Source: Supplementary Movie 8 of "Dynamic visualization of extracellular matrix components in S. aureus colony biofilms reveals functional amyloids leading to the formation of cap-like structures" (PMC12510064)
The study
The authors grow S. aureus colonies on agar containing the optotracer EbbaBiolight 680 (Ebba680), a dye whose fluorescence switches on when it binds a target, to follow colony growth and extracellular matrix together.

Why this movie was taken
It follows SH1001, an agr mutant (agr::tet) of strain SH1000. agr is a quorum-sensing system required for transcription of phenol soluble modulins. The wild type and a mutant without dye were filmed separately. A 10 µl drop of exponential-phase culture was placed centrally on tryptic soy agar with 2 µg/mL Ebba680 in one well of a 6-well plate, at 37 °C. Single panel: brightfield (grey) overlaid with Ebba680 fluorescence (red), 1.25x objective, whole well stitched from tiled images. Images were taken every 30 min for a stated 24 h; the printed clock (h:min:s) runs from 0:00:00 to 21:30:00 in the usable frames. Scale bar 10000 µm. The paper describes regular white dots in images from this setup as reflections (optical artefacts).

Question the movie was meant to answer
How does the agr mutant macrocolony grow, and does Ebba680 fluorescence appear, when and where?

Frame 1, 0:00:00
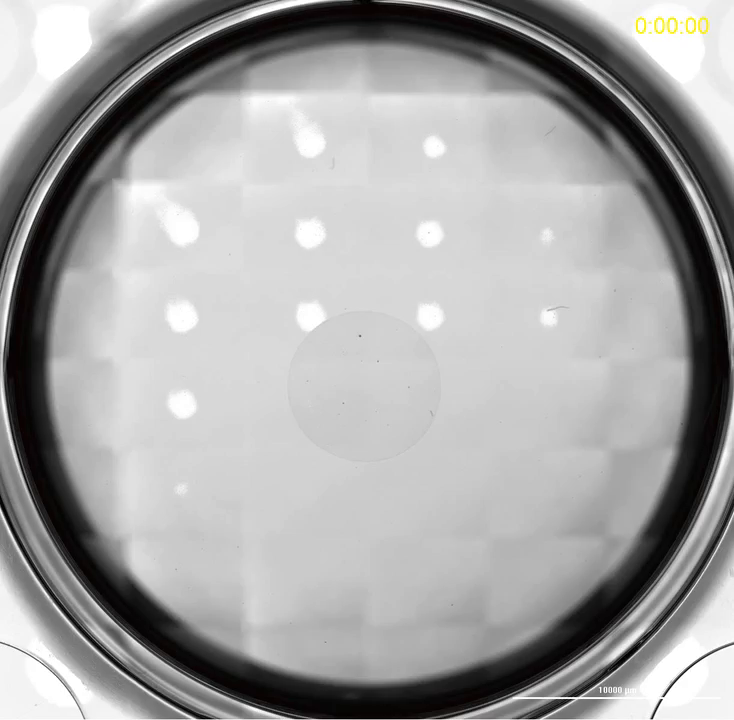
The system is a surface-grown population of *Staphylococcus aureus* that should develop into a macrocolony biofilm. These cocci lack flagella, so a colony widens mainly as dividing cells push outward over nutrient agar, while cells deeper inside come to depend on diffusing oxygen and nutrients. As they crowd, wild-type cells sense secreted autoinducing peptide through AgrC. This activates AgrA, which drives transcription of RNAIII and, directly, of the phenol soluble modulins (PSMs) (PMC3236207). In other work, PSMα peptides promote colony spreading on soft agar, although δ-toxin opposes it (PMC5056675), and some PSMs assemble into amyloid fibrils in the matrix (PMC3369951). SH1001 has agr disrupted, so its cells can divide and crowd but should make little or no PSM. Ebba680 in the agar tests whether this colony still offers something that switches on its fluorescence. That need not be matrix, because this dye is also reported to light up on the staphylococcal cell wall (PMC12494981).

At time zero the bacteria are a freshly deposited, sparse inoculum: the 10 µl drop has left a faint, nearly circular footprint about 7.4 mm across, scarcely darker than bare agar, so the cells are too few or too thinly spread to scatter much light. No Ebba680 fluorescence is visible in or around it, so there are not yet enough binding sites to detect. The regular white spots are reflections, not colonies.

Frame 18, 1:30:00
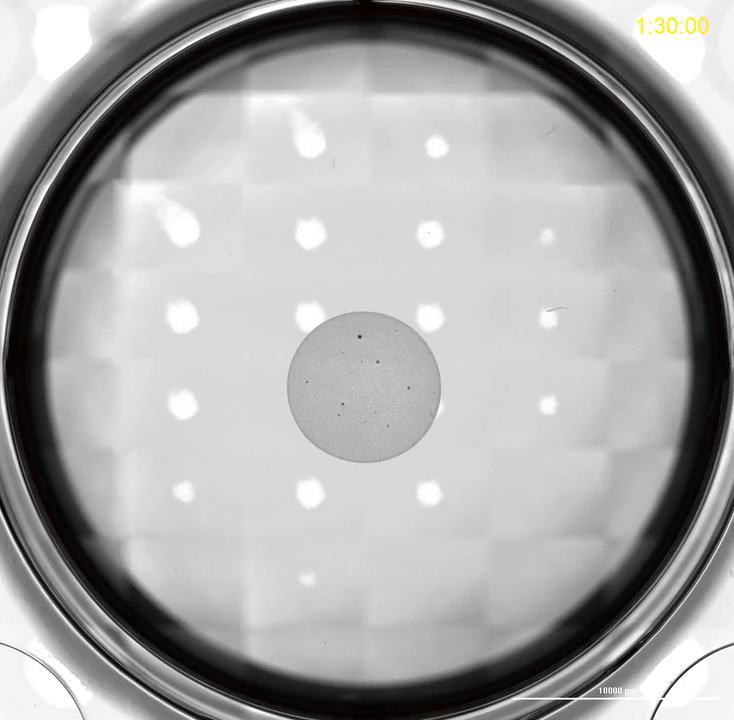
The *agr* mutant cells are multiplying within the ground the drop covered, turning a scattered inoculum into a nearly continuous lawn. The footprint darkens slightly by 0:30, then clearly at 1:00 and 1:30, as more cells scatter the transmitted light. This speeding up fits exponentially growing cells put on rich, warm agar with little lag. At the roughly 25–30 min doubling time typical of *S. aureus*, about three divisions would fit in this interval. Drying of the drop may add to the early contrast.

The population stays about 7 mm wide, so new cells are probably filling gaps between neighbours before crowding pushes them outward. A thin, denser rim emerges, probably where evaporation concentrated cells at the drop's edge. The fixed dark specks, which become more distinct, may be cell clumps or particles.

Ebba680 fluorescence is still absent, so this early gain in cells has not produced detectable dye-binding material. Growth clearly starts without functional *agr*.

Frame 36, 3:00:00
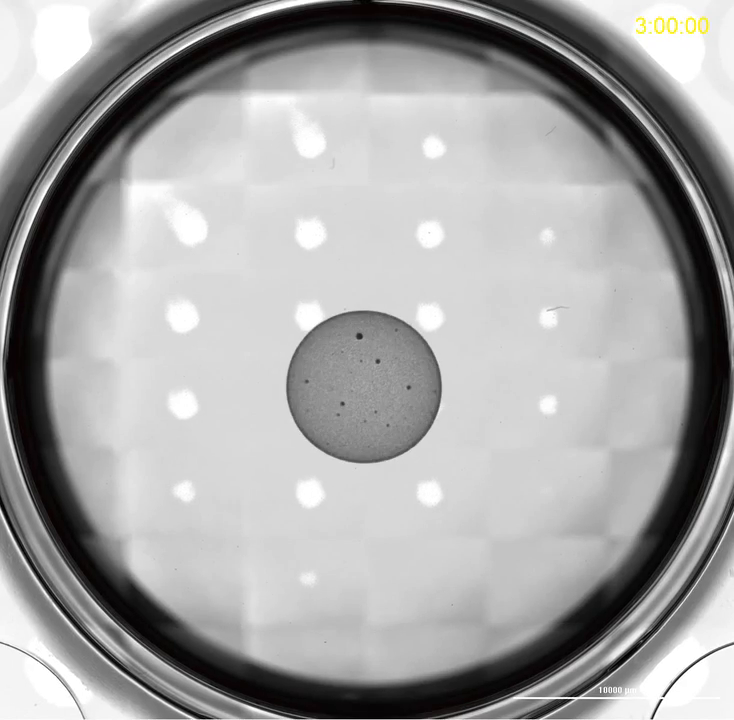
The *agr* mutant cells keep dividing, and the lawn is now building upward into a thicker layer. It darkens at each time point to 3:00 while its width stays near 7.4 mm, the outer edge moving by about 0.1 mm at most. The new cells are therefore probably stacking on and between their neighbours. Without flagella, and probably with little PSM surfactant, they have not yet been pushed far onto bare agar.

The margin darkens most, and by 3:00 it forms a broader dense band that fades inward. Edge cells were probably seeded more densely and can also draw nutrients from uncolonised agar outside, though light bending at a steepening edge could add to the band.

The dark specks stay in place but enlarge, which favours growing cell clumps over the inert particles suggested earlier.

Ebba680 fluorescence is still not visible, so this thickening has outpaced any detectable build-up of dye-binding material. It is too early to attribute that to the loss of *agr*.

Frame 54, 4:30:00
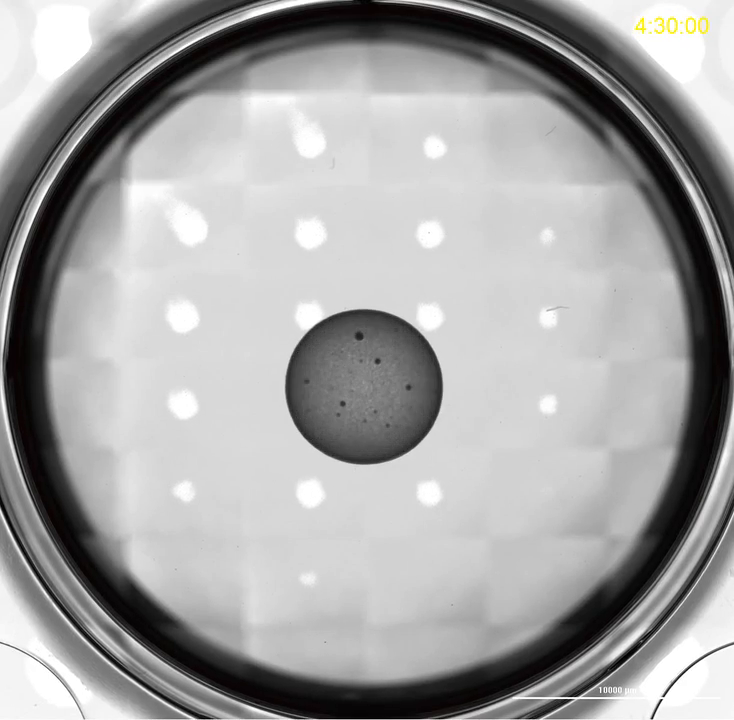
The *agr* mutant colony is still gaining biomass, and growth now looks increasingly uneven from edge to centre. The whole lawn darkens at each half-hour step, but the outer zone darkens most, and by 4:30 a dark band grades into a paler, grainy middle. Central cells probably share a shrinking supply in the agar beneath them, while edge cells also draw on uncolonised medium. Small nutrients can diffuse a millimetre or two through agar in this time, which suits such a broad gradient. Light bending on a sloping flank may contribute.

The margin advances only about 0.05 mm, to about 7.6 mm across, so thickening still dominates over spreading. Its pace is picking up, however, from about 20 µm/h in the previous interval to about 35 µm/h, as if crowding at the edge is now pushing cells outward.

The large specks keep widening, to about 250–270 µm and the biggest to about 400 µm, while their contrast falls as the lawn around them thickens. Steady growth from small dots supports the idea that they are thicker microcolonies founded by cell clumps; several small ones are being overtaken by the lawn.

Ebba680 fluorescence remains undetectable. Dense growth alone has not yet produced a visible signal, and the separately filmed wild type on the same dye agar is also unlit at this age, so the absence cannot be put down to loss of *agr*.

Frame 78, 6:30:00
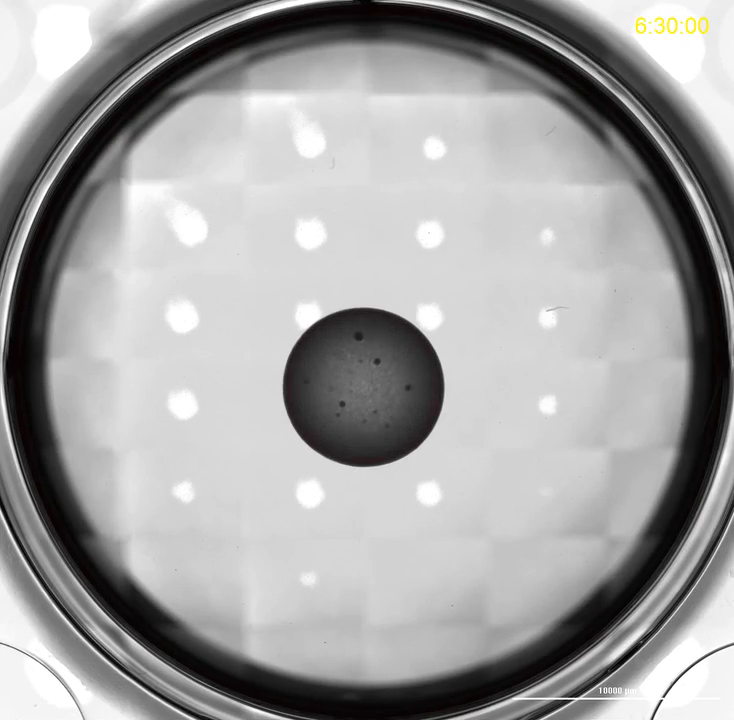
The *agr* mutant colony keeps thickening, and its outer zone is starting to switch on Ebba680. A trace can be picked out at 6:00 and a faint, patchy signal circles the outer zone at 6:30, with none at 5:00 or 5:30. The signal peaks about 0.3 mm inside the margin, just within the edge of the original drop, where the lawn is densest, rather than at the very edge. If it strengthens, agr-driven PSM production is not strictly required for some fluorescence. The simplest alternative is the cells themselves: this dye is reported to bind staphylococcal cell-wall polymers, and its signal rose with cell number in another strain (PMC12494981). A dense edge could then simply bring enough weak binding sites into view, though other matrix components remain possible.

The dark outer band deepens and extends inward while the middle stays paler and grainy, which fits faster biomass gain where cells can draw on fresh agar, although the sloping edge may exaggerate it. Crowded edge cells now push outward by about 0.1 mm in two hours, close to 47 µm/h and faster than before, widening the smooth, round colony to about 7.8 mm. The wild type filmed on the same dye agar advances no faster at this age, so a lack of PSM surfactant does not visibly hold this colony back.

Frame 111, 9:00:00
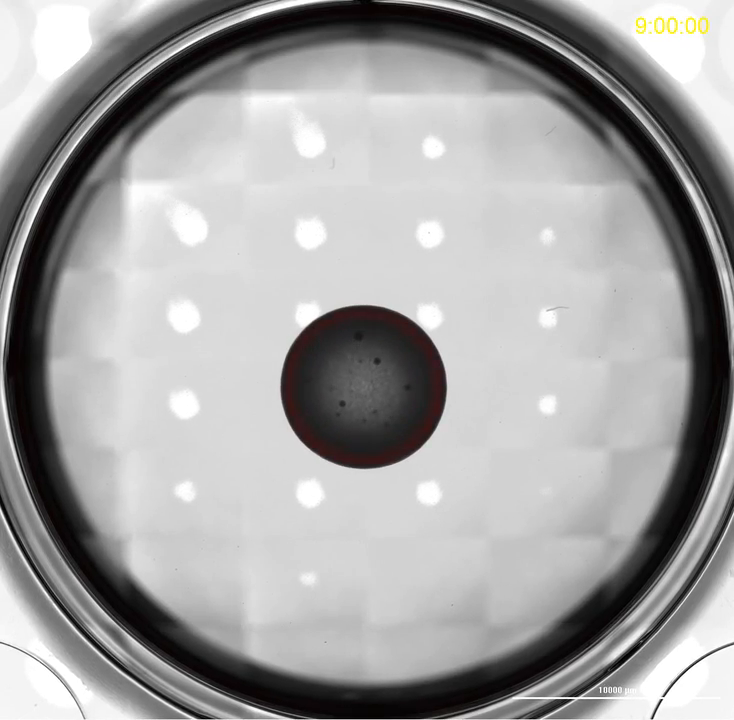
The *agr* mutant colony now clearly switches on Ebba680 in its outer zone, which confirms the faint signal at 6:30. The tinge strengthens through 7:00 and 7:30, then becomes a continuous ring by 8:00 that brightens and broadens inward to roughly 0.7 mm by 9:00. Dye-binding material can therefore accumulate without functional *agr*, so PSM amyloid is probably not the main source of the signal in this colony. Cell-envelope polymers, a known target of this dye (PMC12494981), are the simplest candidate; extracellular DNA or surface proteins, which *agr* mutants may retain better because they make less protease, are others.

The ring coincides with the densest biomass. Its brightest line stays near the edge of the original drop while the margin moves on, so it now lies about 0.4 mm inside. Drying probably concentrated cells there at seeding, and those cells also sit next to fresh agar, so early density, nutrients or dye supply could each set its position. The centre shows no clear signal, although its paler brightfield could mask a weak one.

The colony widens to about 8.0 mm, still round and smooth, so the edge continues its slow, growth-driven advance at about 45 µm/h.

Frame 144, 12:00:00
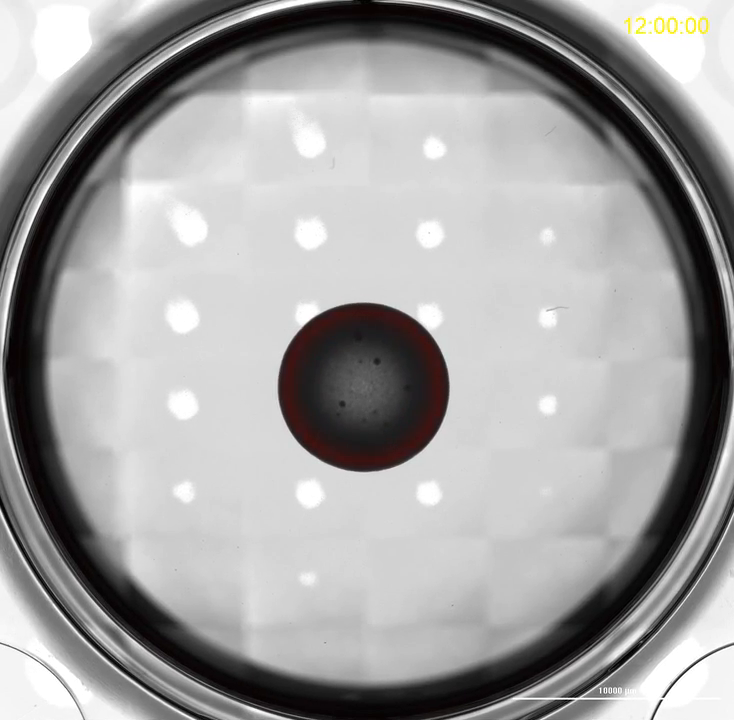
The *agr* mutant colony keeps accumulating dye-binding material in its outer zone, and the Ebba680 ring both strengthens and widens, from roughly 0.7 to 1.1 mm by 12:00. The rise is gradual, without a sudden switch, and already slower per hour than before 9:00. The brightest line remains near the original drop edge, now about 0.5 mm behind the margin. The ring's inner boundary moves toward the centre while the interior specks hold their positions, so resident cells or their matrix are gaining signal, rather than labelled cells moving inward. As it moves in, each zone lights up at roughly the opacity at which the outer zone first did. That favours signal following local cell density, although dye reaching further in could add to it.

A very thin outermost rim stays almost unlabelled, suggesting that the newest, thinnest growth has too few binding sites to show.

The margin advances about 0.13 mm in three hours, to roughly 8.2 mm across, at about 44 µm/h and still smooth and round. With the specks fixed, outward pushing appears confined to the edge. The centre stays pale and grainy, darkening only slightly, and several specks fade further, as if the surrounding lawn is slowly catching up in density.

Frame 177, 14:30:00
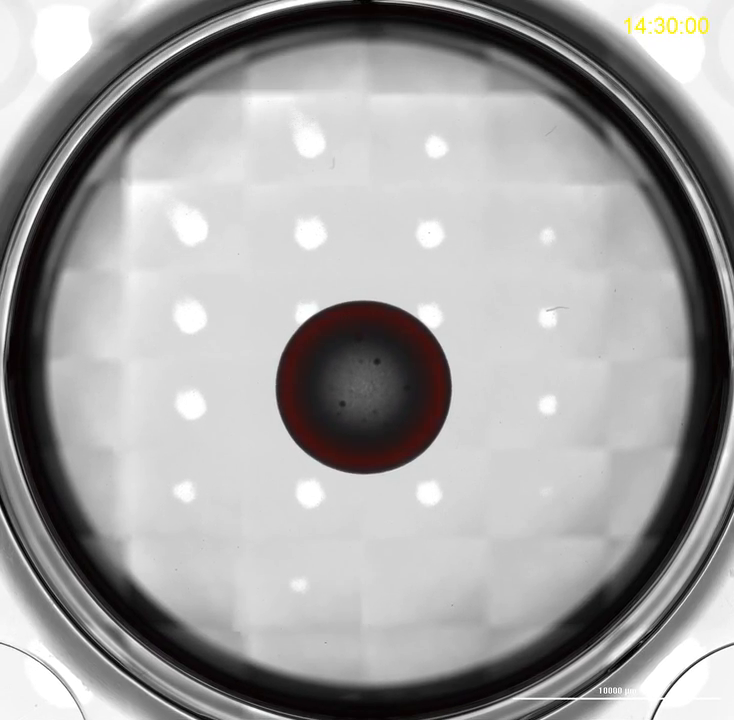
The *agr* mutant colony has settled into steady outward growth, with dye-binding material still building up well behind its advancing edge. The margin moves about 0.11 mm in 2.5 h, taking the colony to roughly 8.4 mm across at about 43 µm/h, almost unchanged over the past hours. Nearly constant radial speed suggests that only a narrow band of well-fed edge cells drives expansion; the whole population dividing freely would widen the colony ever faster.

The Ebba680 ring strengthens modestly and broadens to about 1.4 mm. Both boundaries move, the inner one about 0.2 mm toward the centre and the outer one about 0.1 mm onto ground that was bare agar or unlabelled rim at 12:00. Its brightest line barely shifts and still marks the edge of the original drop, so the ring is spreading from a fixed zone and is not carried along by the margin. The thin dim rim persists, consistent with new growth taking an hour or two to become dense enough to show, although edge refraction could mask some signal there.

Interior specks stay in place, and one near the ring fades into the darkening lawn, so resident cells there are probably still adding biomass. The centre remains pale, without clear dye signal.

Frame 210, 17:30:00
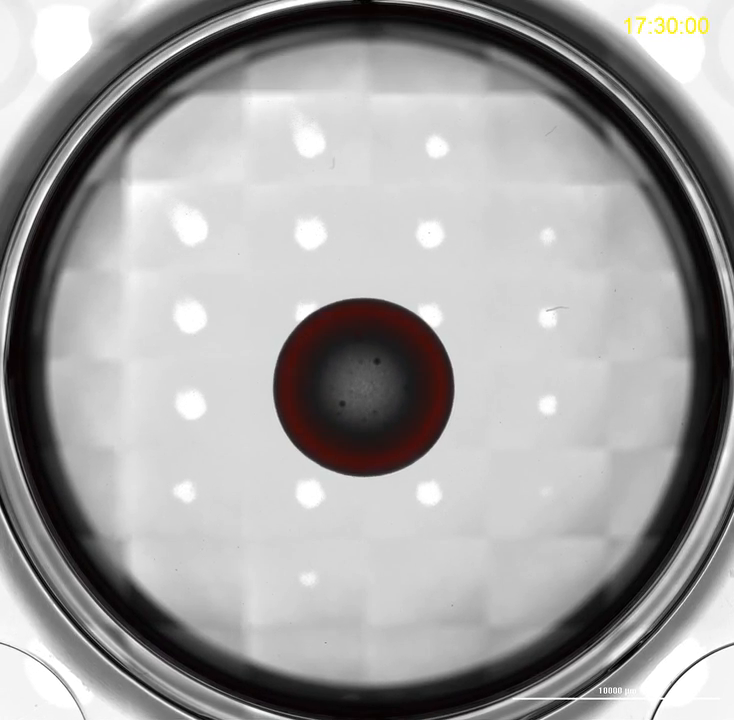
The *agr* mutant colony continues its slow, edge-driven expansion, and dye-binding material keeps accumulating at a gentler pace. The margin advances about 0.13 mm in 3 h, to roughly 8.7 mm across. At about 42 µm/h this is close to the earlier speed, so edge cells still seem well supplied by fresh agar.

The Ebba680 ring widens to roughly 1.6 mm in both directions. Its brightest line stays at the edge of the original drop, now about 0.65 mm behind the margin, and gains a further seventh or so in strength. The inner boundary continues toward the centre at least as far as the outer one follows the margin. Newly colonised ground just outside the drop brightens about twice as fast as the peak. Cells behind the margin are therefore still adding binding sites, most quickly where growth is youngest, which gives no sign that free dye has run out there.

Inside the ring, the dark zone encroaches a little on the pale centre and hides two more specks, suggesting continued thickening there. This zone is not as opaque as the ring itself, and its outer part already carries weak dye signal. It fits a lawn still approaching the density at which the signal becomes visible, although dye supply may also be lower away from fresh agar.

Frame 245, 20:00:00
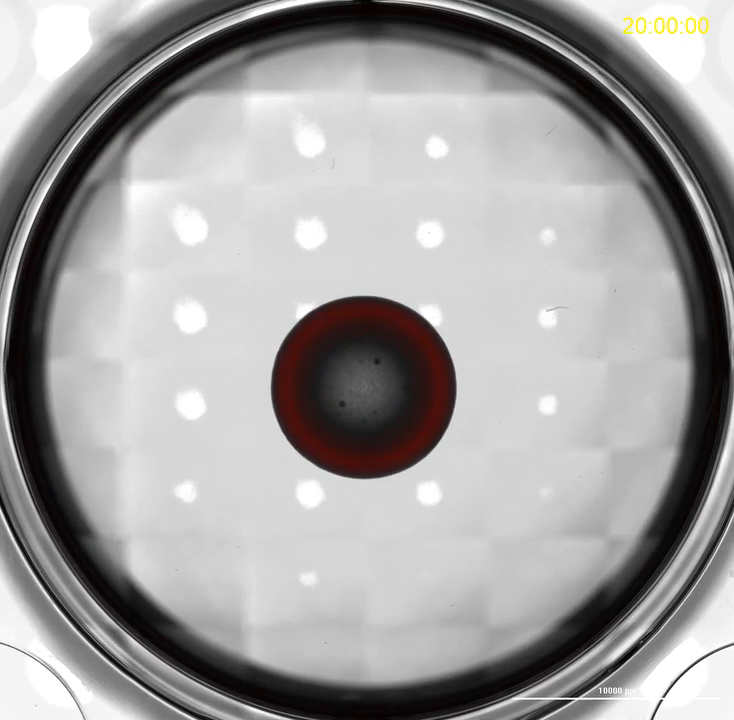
The *agr* mutant colony is still expanding at its edge, and its Ebba680 pattern now separates clearly from the margin. The margin advances about 0.10 mm in 2.5 h, to roughly 8.9 mm across, with a smooth, round outline and no sectors or outgrowths. The speed, about 41 µm/h, is only slightly below the 47 µm/h of its early expansion, so edge cells are running short of nutrients very slowly, if at all.

Ebba680 signal rises by about a tenth at its peak, and the strongest band sits nearly 0.8 mm behind the margin, where the edge of the original drop lay. It has stayed there since the signal first appeared, while the margin has moved on and left a dimmer zone outside it. The ring is therefore not moving with the edge. Dense early seeding at the drop's edge, combined with access to fresh agar, would explain both the thickest lawn and the most binding material there. Newer ground outside is thinner and dimmer but is gaining signal faster.

The centre changes little. Its two large specks stay fixed and it shows no clear dye signal. The interior layer is therefore not flowing sideways, but slow upward growth could go unnoticed in this view.

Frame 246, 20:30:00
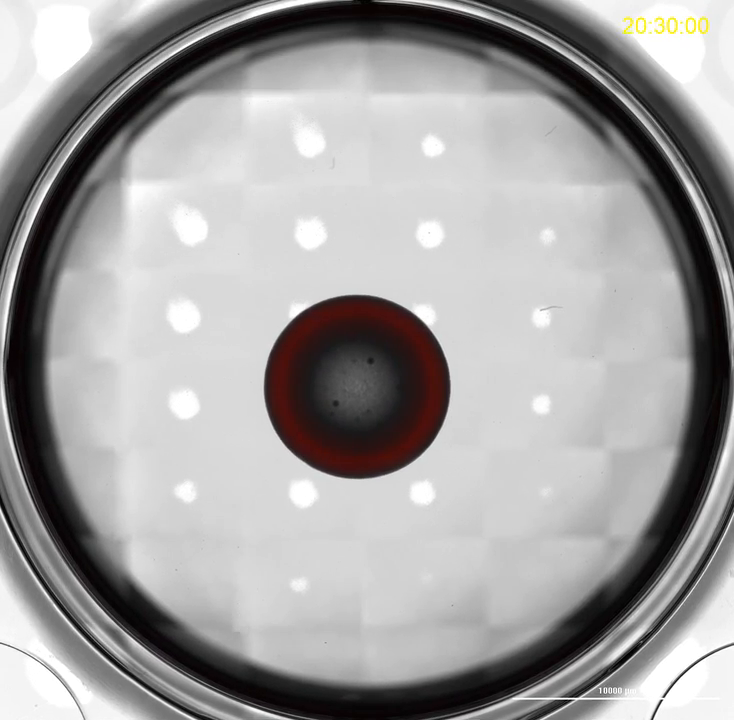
The *agr* mutant colony barely changes over this half hour, remaining a smooth, round, roughly 8.9 mm disc. The whole colony appears displaced sideways, but neighbouring reflections and a fibre on the agar shift with it, so this is an image-stitching offset and not colony sliding.

The margin advances only about 20 µm, in line with the speed of the preceding hours. The Ebba680 ring keeps its position at the original drop edge and, within about one per cent, its strength, so dye-binding material shows no rapid gain or loss.

The two large central specks keep the same spacing and orientation, so the interior layer is neither stretching nor flowing sideways.

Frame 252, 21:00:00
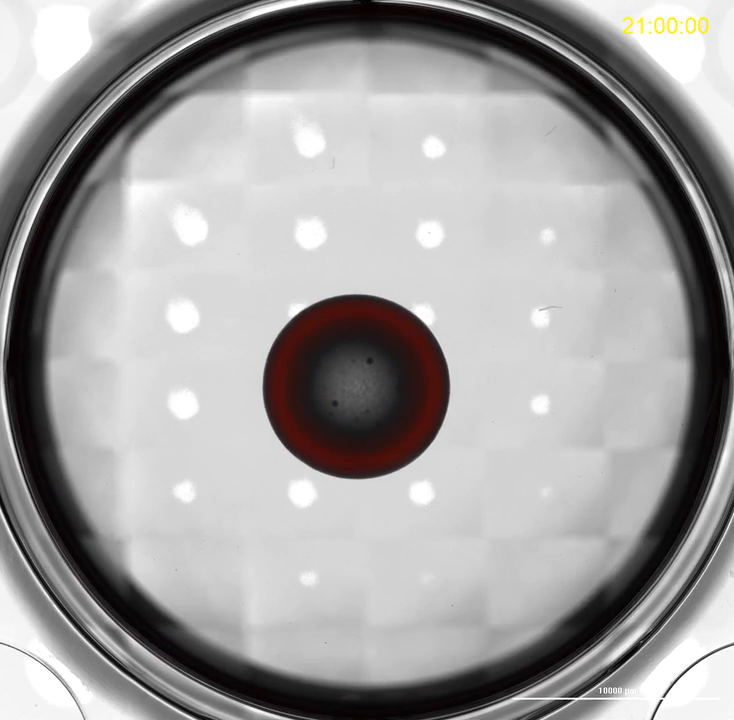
The *agr* mutant colony continues its slow growth without visibly changing state. It is now about 9.0 mm across, and the margin has gained about 20 µm in half an hour, so edge cells are still pushing outward at close to 40 µm/h.

The Ebba680 ring stays at the original drop edge, about 0.8 mm behind the margin, with a dimmer zone outside it and a dark, weakly labelled zone inside. Its strength rises by only a few per cent, too little to see by eye, so binding material is still being added slowly and none is visibly lost. This cannot tell whether binding sites or free dye set the slow pace.

The central specks keep their spacing and the outline remains intact, so there is no sign of lateral flow or cell loss from the edge. The wild type filmed on the same dye agar also stays a compact disc and spreads no faster, so compactness here is not evidence of missing PSMs.

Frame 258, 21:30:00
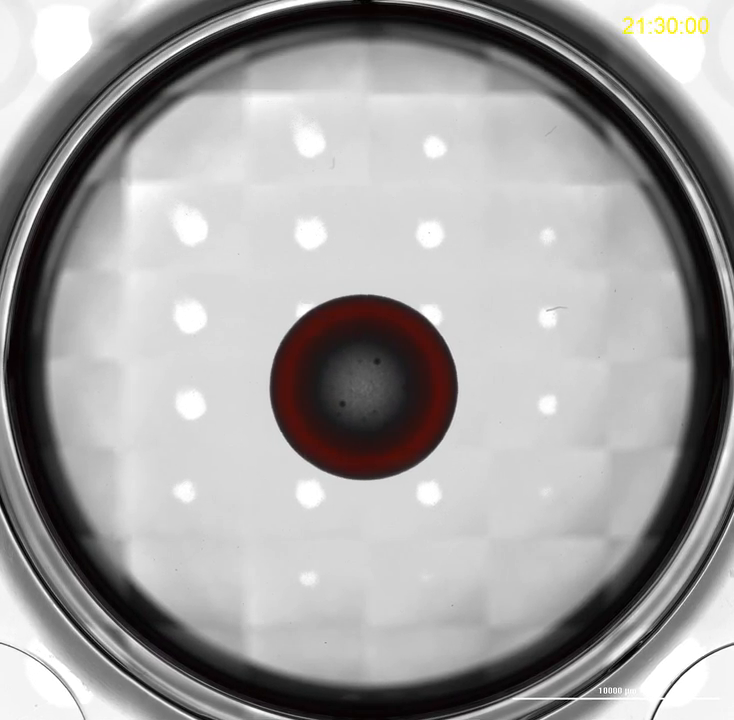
The *agr* mutant colony ends the movie still in slow, edge-driven growth, with no visible change of state. It measures about 9.0 mm across, another 20 µm or so per side, which keeps the late speed near 40 µm/h. Its sideways displacement is again a stitching offset shared by nearby reflections and the fibre. The Ebba680 ring keeps its position at the original drop edge and nearly the same strength, and the central specks keep their spacing, so no late matrix loss, cell loss or interior flow is evident. The originally seeded centre remains without clear fluorescence, so cell age alone does not produce the signal; local density and closeness to fresh nutrients, oxygen or dye probably matter more.

Overall, cells lacking functional *agr* built a smooth colony and gained peripheral dye-binding material, faint from about 6:00–6:30 and clear by 8:00. PSM production is therefore probably not required for some signal. The wild type filmed on the same dye agar lights up at about 5:30 and becomes far brighter. If the two movies share display settings, most of the normal signal depends on *agr*, directly or indirectly.

